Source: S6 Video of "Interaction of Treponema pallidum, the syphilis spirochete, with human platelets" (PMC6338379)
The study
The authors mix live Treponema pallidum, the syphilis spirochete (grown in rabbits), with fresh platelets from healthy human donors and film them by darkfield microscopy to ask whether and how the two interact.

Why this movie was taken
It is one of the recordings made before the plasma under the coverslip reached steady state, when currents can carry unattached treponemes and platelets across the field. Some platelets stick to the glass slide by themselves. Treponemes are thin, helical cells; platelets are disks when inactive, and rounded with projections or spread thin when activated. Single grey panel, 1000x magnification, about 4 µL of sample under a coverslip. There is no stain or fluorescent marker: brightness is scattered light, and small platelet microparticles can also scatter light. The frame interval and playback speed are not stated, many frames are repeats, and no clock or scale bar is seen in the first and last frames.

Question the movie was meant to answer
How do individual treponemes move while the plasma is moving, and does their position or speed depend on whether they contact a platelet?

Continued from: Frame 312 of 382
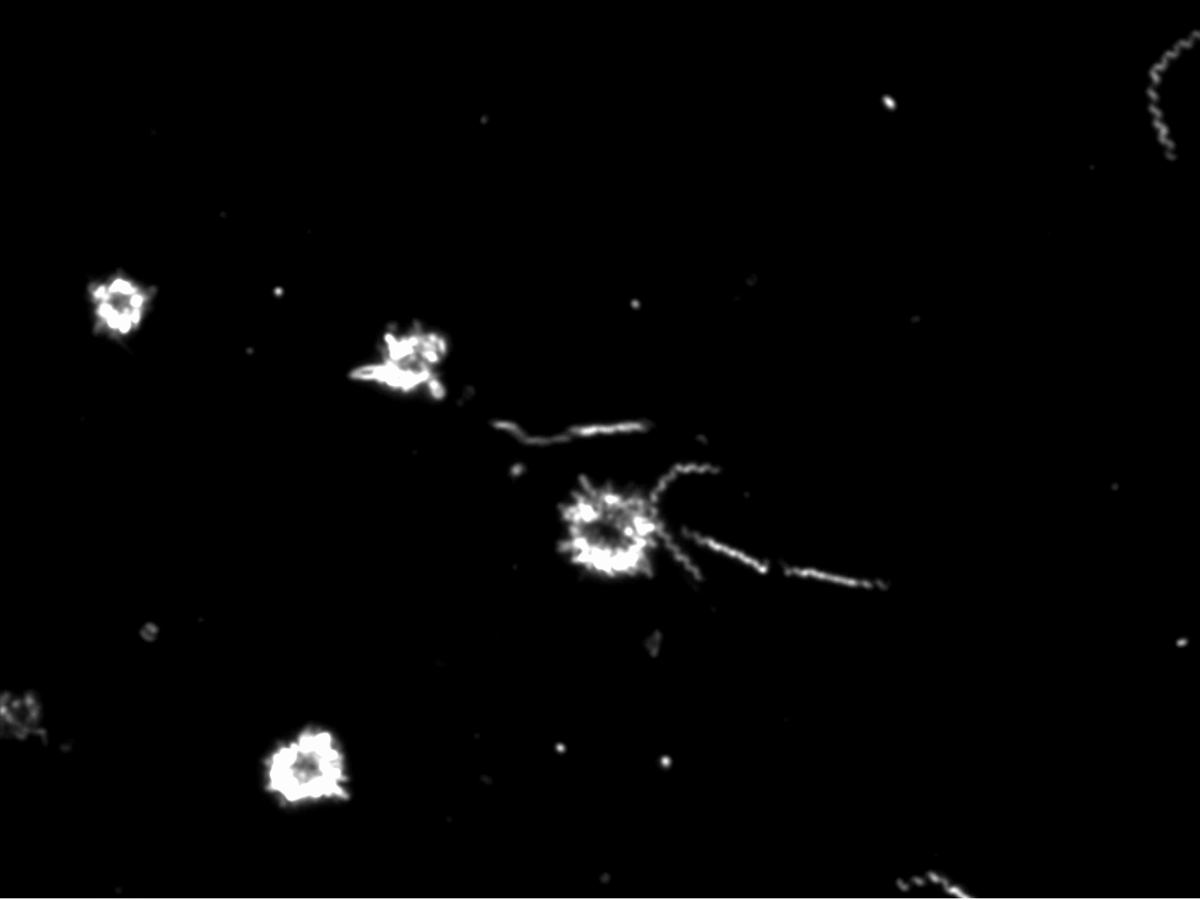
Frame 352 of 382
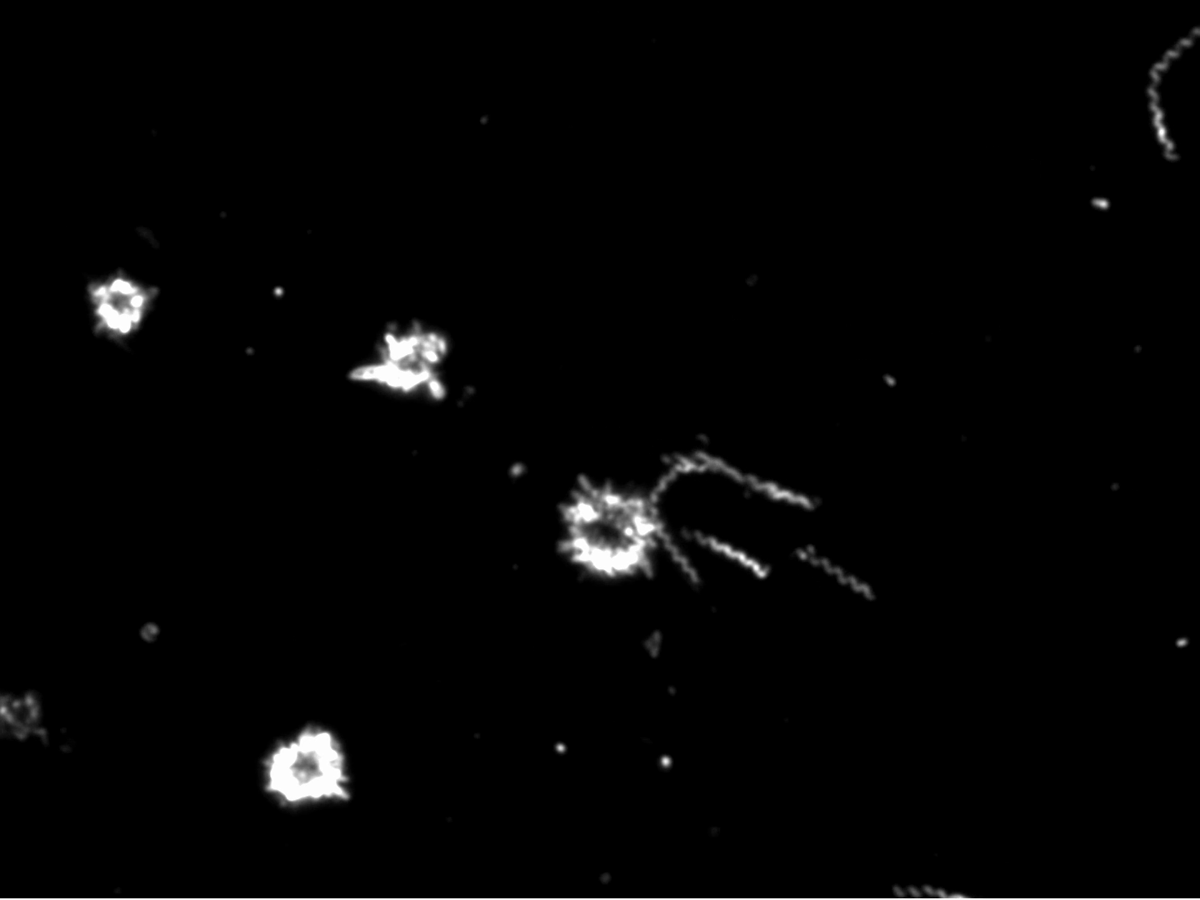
The released treponeme now crosses a treponeme held by the large platelet, raising the question of contact between bacteria. Its mid-body bend reaches the held cell's arm by about frames 332-339, and the crossing shifts toward its rear by the current frame. Both ends still advance, so it is sliding past or over the held cell, with no arrest yet. It covers some 80-95% as much distance as suspended particles before the crossing, then only about two-thirds. Its progress per frame hardly changes, but particles near and far all advance more per frame from about frame 331, which points to uneven playback rather than faster local flow. Relative to the plasma, the cell has therefore slowed. Weak drag against the held cell could cause this, but so could slower flow beside the platelet or near the glass, and the two cells may lie at different depths.

Its bend deepens to a V before contact, then the front arm swings downstream, probably through flagellar torque with help from flow.

The fourth treponeme changes shape rather than simply sliding back. Its near end returns downstream and curls into a small hook, while its far end stays back and then draws in, so its visible length falls by about a fifth and its body turns more steeply. Bending or tilting out of the focal plane about a loose restraint near that near end fits better than steady crawling. The other held cells stay in place.

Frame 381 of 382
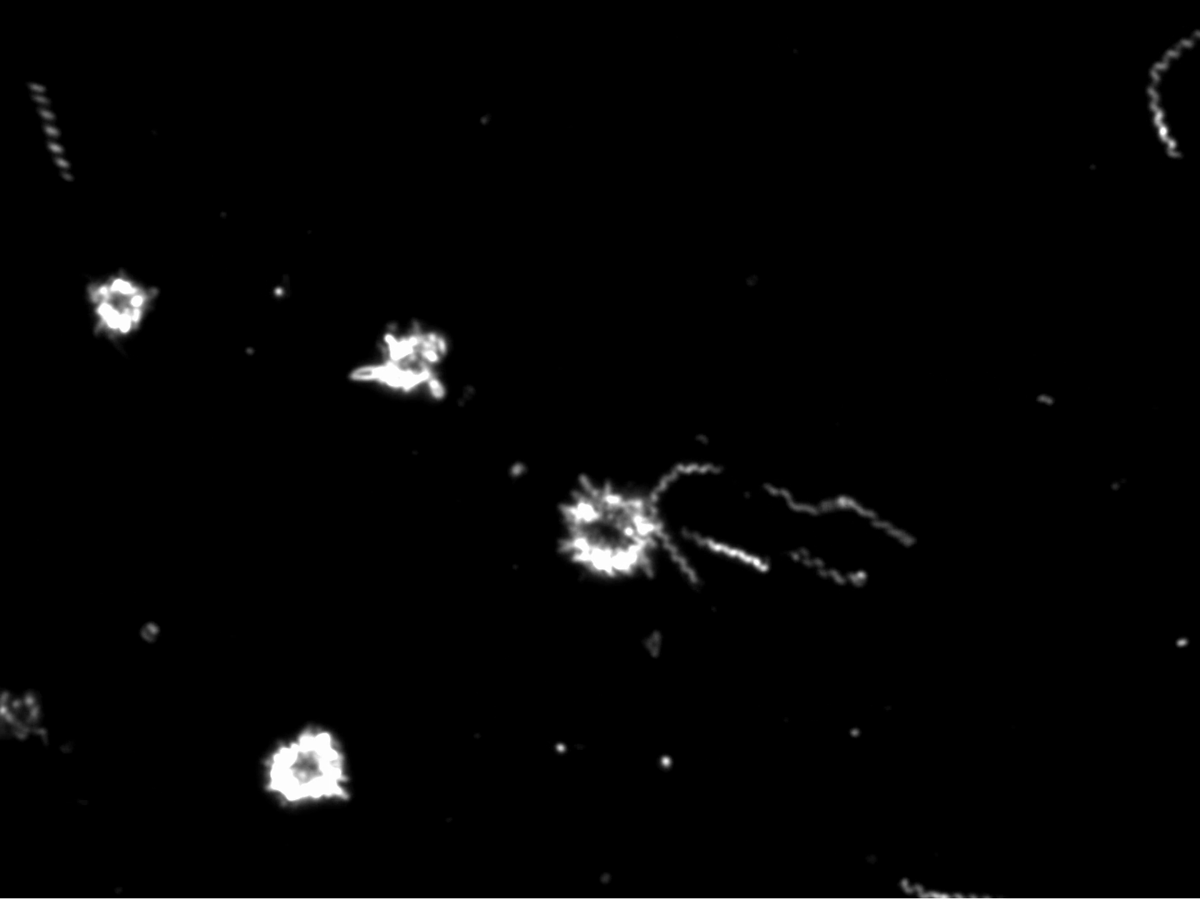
The released treponeme passes the held cell without being caught, so their crossing caused no lasting adhesion. A gap opens behind its rear by about frames 372-374, and the held arm then lies where it did before, showing no sign of lasting drag. Over the interval the drifting cell covers only about two-thirds as much distance as the nearest particle. It still lags over the few frames after the gap opens, so slower flow near the glass or the platelet probably accounts for much of the lag, though weak drag during the crossing cannot be excluded. The cell first straightens and then kinks again at mid-body, probably through flagellar torque, with shear possibly helping.

A new treponeme enters upstream, nearly broadside to the flow, and moves almost as fast as that particle, as expected for passive transport.

The fourth treponeme shows the largest change among the held cells. Its visible length shrinks to little more than half what it was for most of the film, its near end brightens to a compact knob around frames 359-370, and its far part steepens; by the current frame it has partly lengthened again. Such foreshortening suggests that it tilts or coils out of the focal plane while its near end stays roughly in place, so the restraint lets the cell move in depth. Flagellar torque probably drives this, with flow possibly lifting the loose part. The other cells by the large platelet and those at the edges remain held. In this film, platelet contact can slow or hold treponemes reversibly, but it is not the only apparent restraint.

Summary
*Treponema pallidum* cells flex in plasma flowing past activated platelets that remain fixed, probably to glass. Drag carries free treponemes downstream, while adhesion or friction restrains others. Throughout, bodies coil, kink and straighten, probably through periplasmic flagellar rotation with some help from shear.

One treponeme reaches the small ringed platelet by about frame 13 and stays there, shifting its contact by frame 159. It slides along the platelet (frames 171-203), nearly stalls (203-221), slips again, and separates by about frame 244. Weak bonds that break and re-form could explain this, although snagging on projections remains possible. It then drifts past the irregular platelet group (261-312) and across a held treponeme (332-372) without arrest, though it slows relative to the plasma at that crossing.

Treponemes touching the large platelet hold position throughout. Another free cell stops at the field edge by about frame 115, with no platelet visible there. Thus flow supplies most travel, and local contacts determine which cells stay.

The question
The movie answers this partly. Free treponemes move downstream at roughly the pace of suspended particles (frames 1-99, 147-235), so flow explains most of their travel. The clearest evidence for contact dependence is one cell's record: held at a platelet (13-159), sliding at about half particle speed (171-203), slowed to about one-seventh (203-221), then drifting after release (244-381). Treponemes at the large platelet also hold position.

Speed alone is a weaker guide than arrest. During its last slip this cell covered about half the distance of the nearest particle (221-248), and once free it covered only about two-thirds as much as that same particle (248-285). It then slightly outpaced it (285-312) and later lagged again, so depth and local flow also set its pace. Cells without visible platelet contact are restrained too, and passing close to a platelet did not stop the drifter. Few cells, hidden ends, unknown depth, uneven playback and no time scale prevent measuring binding frequency, absolute speed or any swimming contribution.

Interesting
1. Sliding contact. The treponeme slides, stalls and slips before release (171-244). Adhesins might move within the outer membrane, or bonds might turn over. In another spirochete, *Borrelia burgdorferi*, adhesion to endothelium under flow includes slow dragging and pauses on stretchy tethers, and a *T. pallidum* adhesin, Tp0751, promotes such interactions when expressed there [PMC5431505]. I am confident of the sliding, but not its mechanism. Controlled flow, adhesin- or integrin-blocking antibodies and killed treponemes could separate bonding, snagging and motility.

2. Restraint away from platelets. One cell pivots about a fixed end by about frame 115. The fourth cell near the large platelet shifts upstream (299-312); its near end then returns as its visible length falls to little more than half (312-376), so it probably tilts or coils in depth on a loose hold. Glass-bound plasma fibronectin, which the *T. pallidum* protein TP0136 binds [PMC4368718], or elastic tethers could anchor such cells. Restraint is likely; the anchor is unknown. Passivated versus fibronectin-coated glass, with membrane and protein labels, would test this.

3. Platelet edge change. One projection of the small platelet lengthens slightly by about frame 147, while the treponeme is in contact elsewhere on its margin. It then keeps nearly the same length but swings gradually downstream, looking knobbed by frame 381, while a spike on an uncontacted platelet does not change. It might be continued activation, a response to contact, or bending by flow. The change is small and seen in one platelet, so confidence in a cause is low. Actin and calcium imaging of contacted and uncontacted platelets would test this.

